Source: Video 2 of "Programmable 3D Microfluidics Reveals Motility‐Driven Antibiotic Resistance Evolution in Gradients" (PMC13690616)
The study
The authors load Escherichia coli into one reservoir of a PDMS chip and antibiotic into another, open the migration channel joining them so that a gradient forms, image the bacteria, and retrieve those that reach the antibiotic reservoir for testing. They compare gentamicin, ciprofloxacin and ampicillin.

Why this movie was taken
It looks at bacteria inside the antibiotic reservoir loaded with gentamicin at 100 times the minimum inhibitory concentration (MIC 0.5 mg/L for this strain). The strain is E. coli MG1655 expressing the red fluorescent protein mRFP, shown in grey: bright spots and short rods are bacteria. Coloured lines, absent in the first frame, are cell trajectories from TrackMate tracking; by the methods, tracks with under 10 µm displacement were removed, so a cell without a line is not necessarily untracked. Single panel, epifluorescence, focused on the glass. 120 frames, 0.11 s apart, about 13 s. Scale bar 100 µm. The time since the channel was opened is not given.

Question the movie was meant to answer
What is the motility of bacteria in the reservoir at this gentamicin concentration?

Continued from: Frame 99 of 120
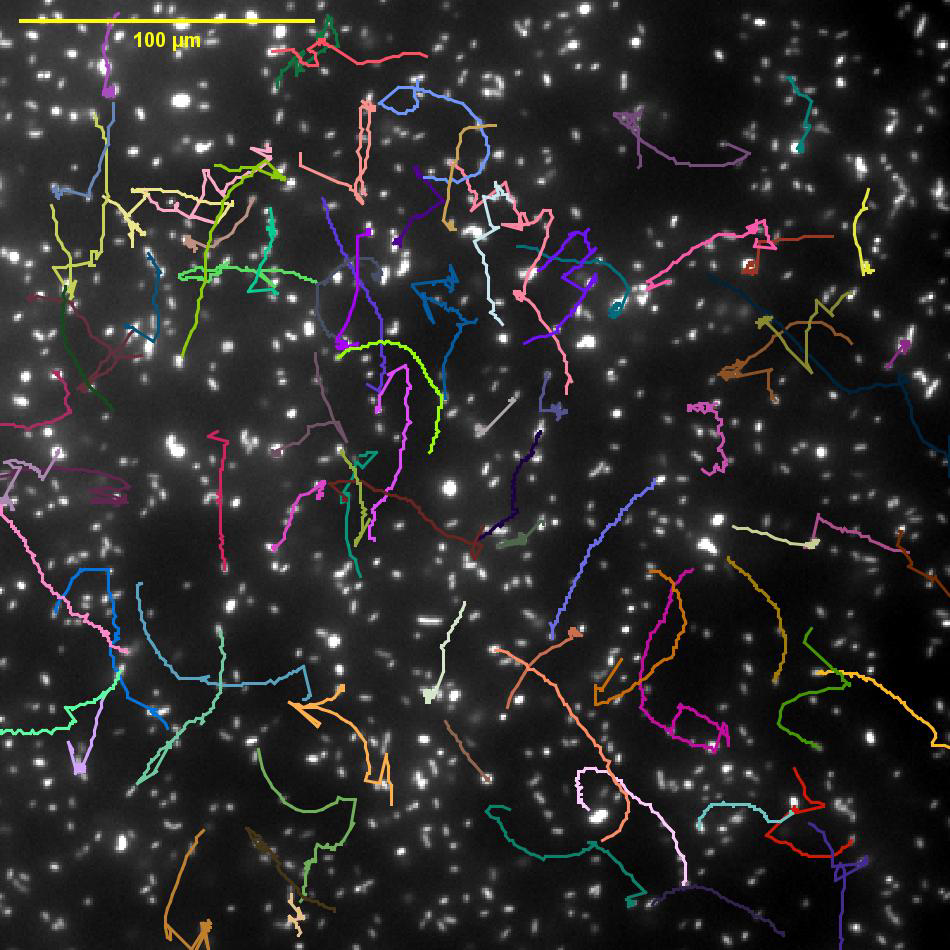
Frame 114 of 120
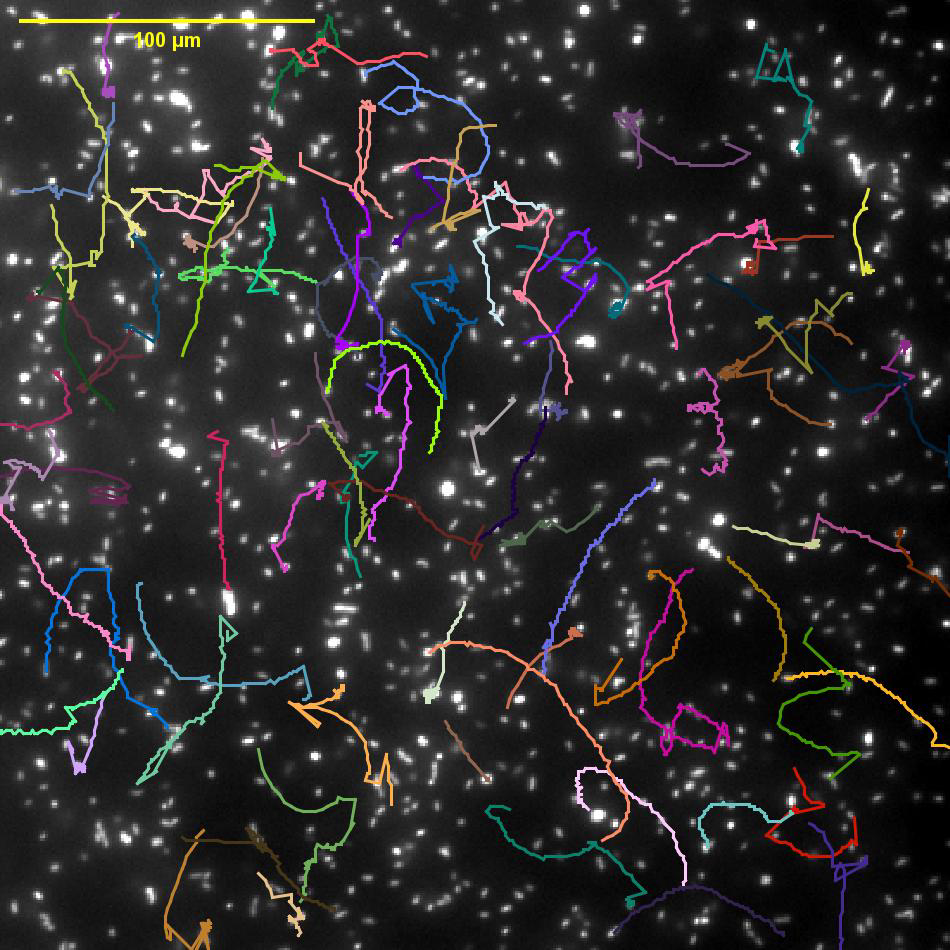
Many of these E. coli still swim in the gentamicin reservoir at about 12.4 s, so their motors show no collective loss of power over nearly the whole movie. A cell below the centre swims another 22 µm or so in 1.65 s (about 13 µm/s), and its straight path now bends counterclockwise. The slow swimmer just above the centre, still at about 6–7 µm/s, has now turned back on itself through a smooth counterclockwise arc nearly 40 µm wide, so even weakly moving cells can be steered by the wall for many seconds.

The slow swimmer right of centre keeps about 7 µm/s. The one left of centre swims steadily until it runs into a bright group of cells and stops against it, which brings its average down to about 3 µm/s; the timing points to contact or adhesion rather than failing drive. One new straight segment near the centre is too fast for E. coli and is probably a linking error.

Thirteen seconds is short beside the half hour or more over which aminoglycoside mistranslation opens pores and membrane voltage goes awry in other work (PMC7406350, largely with kanamycin), so continued swimming shows energised motors, not survival.

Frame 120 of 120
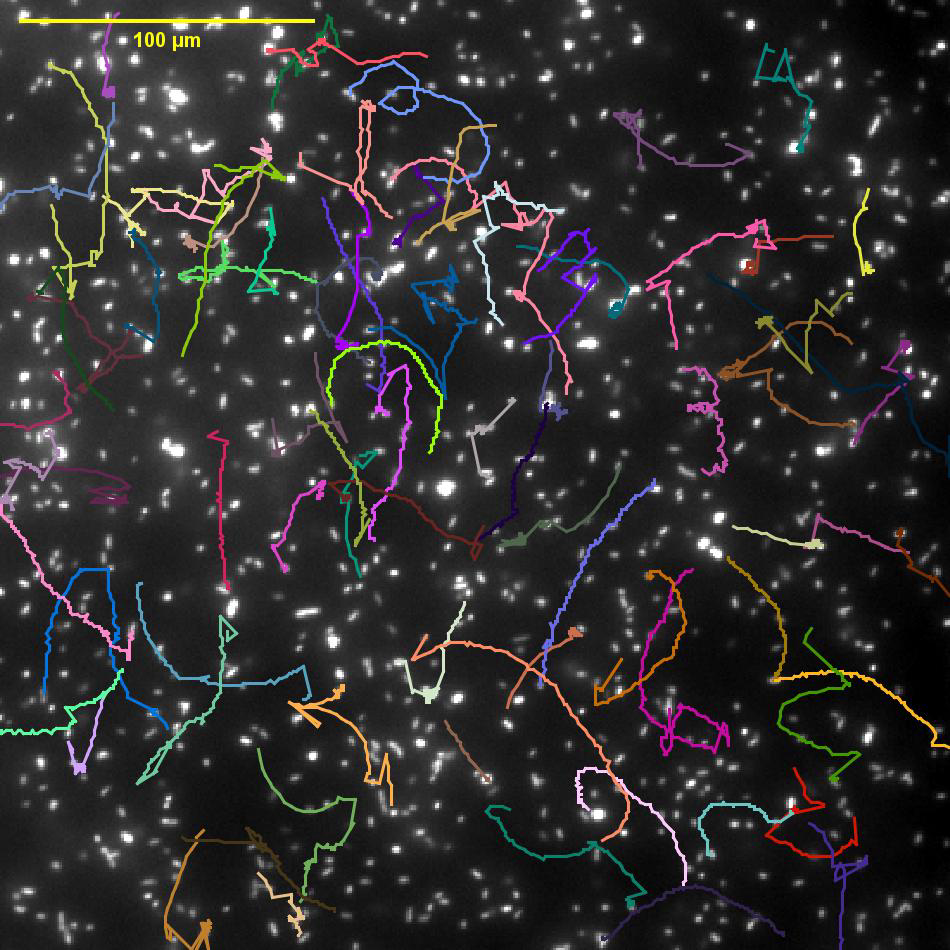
Many of these E. coli still swim at about 13.1 s, so the movie ends with no collective loss of motor power at a nominal 100 times the MIC. In the last 0.66 s, a swimmer near the centre advances about 18 µm (roughly 25 µm/s) on a smooth counterclockwise bend. Its line starts at a halted cell, but that cell is still in place; the swimmer only passed by. The slow swimmer right of centre keeps about 7–8 µm/s, while the one left of centre stays pressed against bright cells.

Below the centre, a halted track jumps about 10 µm onto a swimmer's path just as that swimmer's track jumps elsewhere. This is an identity swap, so neither corner shows a tumble or release.

Overall, flagella remain energised and cells swim actively here. Counting bodies rather than lines, roughly four to five in ten of the cells in focus are swimming, typically at about 14 µm/s and with the fastest near 25 µm/s, and that share is as high now as at the start. The rest are nearly still within the 13 s, stuck or unpowered. The movie cannot show a modest effect of gentamicin on speed without an untreated control, nor establish survival or resistance.

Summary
*E. coli* swims by turning helical flagella with motors driven by the proton-motive force. Gentamicin disturbs translation, and because flagella already built need no new protein, swimming can outlast that block while the membrane stays energised. Many hundreds of mRFP-labelled cells, mostly separate rods, lie at or near the glass from the start. By 1.65 s several have run about 25–35 µm in opposing directions, which excludes flow as the sole cause. Away from the drawn lines, about 37–40% of followed cells move faster than 5 µm/s, with a median near 14 µm/s and the fastest near 25 µm/s. These values do not fall over 13 s, so I saw no collective slowing.

Swimmers curve mostly counterclockwise as displayed: clear bends go that way about seven times as often as the other. The clearest is a cell near the top that makes a U-turn by 7.9 s and then straightens. Bright clusters stay in place, probably stuck to the glass, and other cells stay halted while swimmers pass them.

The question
Bacteria in the 100× MIC gentamicin reservoir are actively motile. Frames 16 and 30 show it first, and frames 60, 84, 99 and 120 show that it persists. Roughly four to five in ten cells in focus swim at any time. This is an estimate for cells near the glass, since fast cells are easily lost in the crowd and those above the focal plane are not counted. In the companion movies at 100× MIC ciprofloxacin and ampicillin, the same measurement finds only about 4% and under 1% of followed cells above 5 µm/s, if the frame interval is the same and leaving out the regions under drawn tracks. Exposure times are not given for any of them, so this contrast cannot be put down to the drug alone. The drawn lines cannot give the motile fraction or the tumble rate, because tracks displaced under 10 µm were removed and crowding causes identity swaps. With no untreated control, a modest effect on speed could be missed. Local drug concentration is not shown. Thirteen seconds of swimming shows energised motors, not survival, growth or resistance.

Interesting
1. Counterclockwise bends outnumber clockwise ones by 335 to 50, and the fastest swimmers, above 20 µm/s, show almost no clockwise ones. Hydrodynamic guidance by the wall is likely. I am confident of the handedness bias. Imaging above the glass, at the opposite wall and in three dimensions would test whether it depends on the surface.

2. A few cells swim slowly and steadily beside much faster ones. One right of centre covers most of 80 µm at about 6 µm/s over the whole movie; another, equally slow, turns back on itself in a counterclockwise arc nearly 40 µm wide. A third stops only on meeting bright cells. Slow swimming could reflect weaker proton-motive force, wall drag or fewer flagella. The slowness is clear, its cause is not. Membrane-potential dye, flagellar labelling and an untreated control would separate these.

3. Several halted tracks seem to depart (frames 60–120), but in most of those I examined closely the halted cell stays in place and a passing swimmer takes its line. The movie therefore gives no clear case of release from the glass, and I am fairly confident that most such departures are swaps. Whether halted cells are stuck, dead or without motor power stays open. Sparse labelling at a higher frame rate, with the same halts compared without gentamicin, would test it.

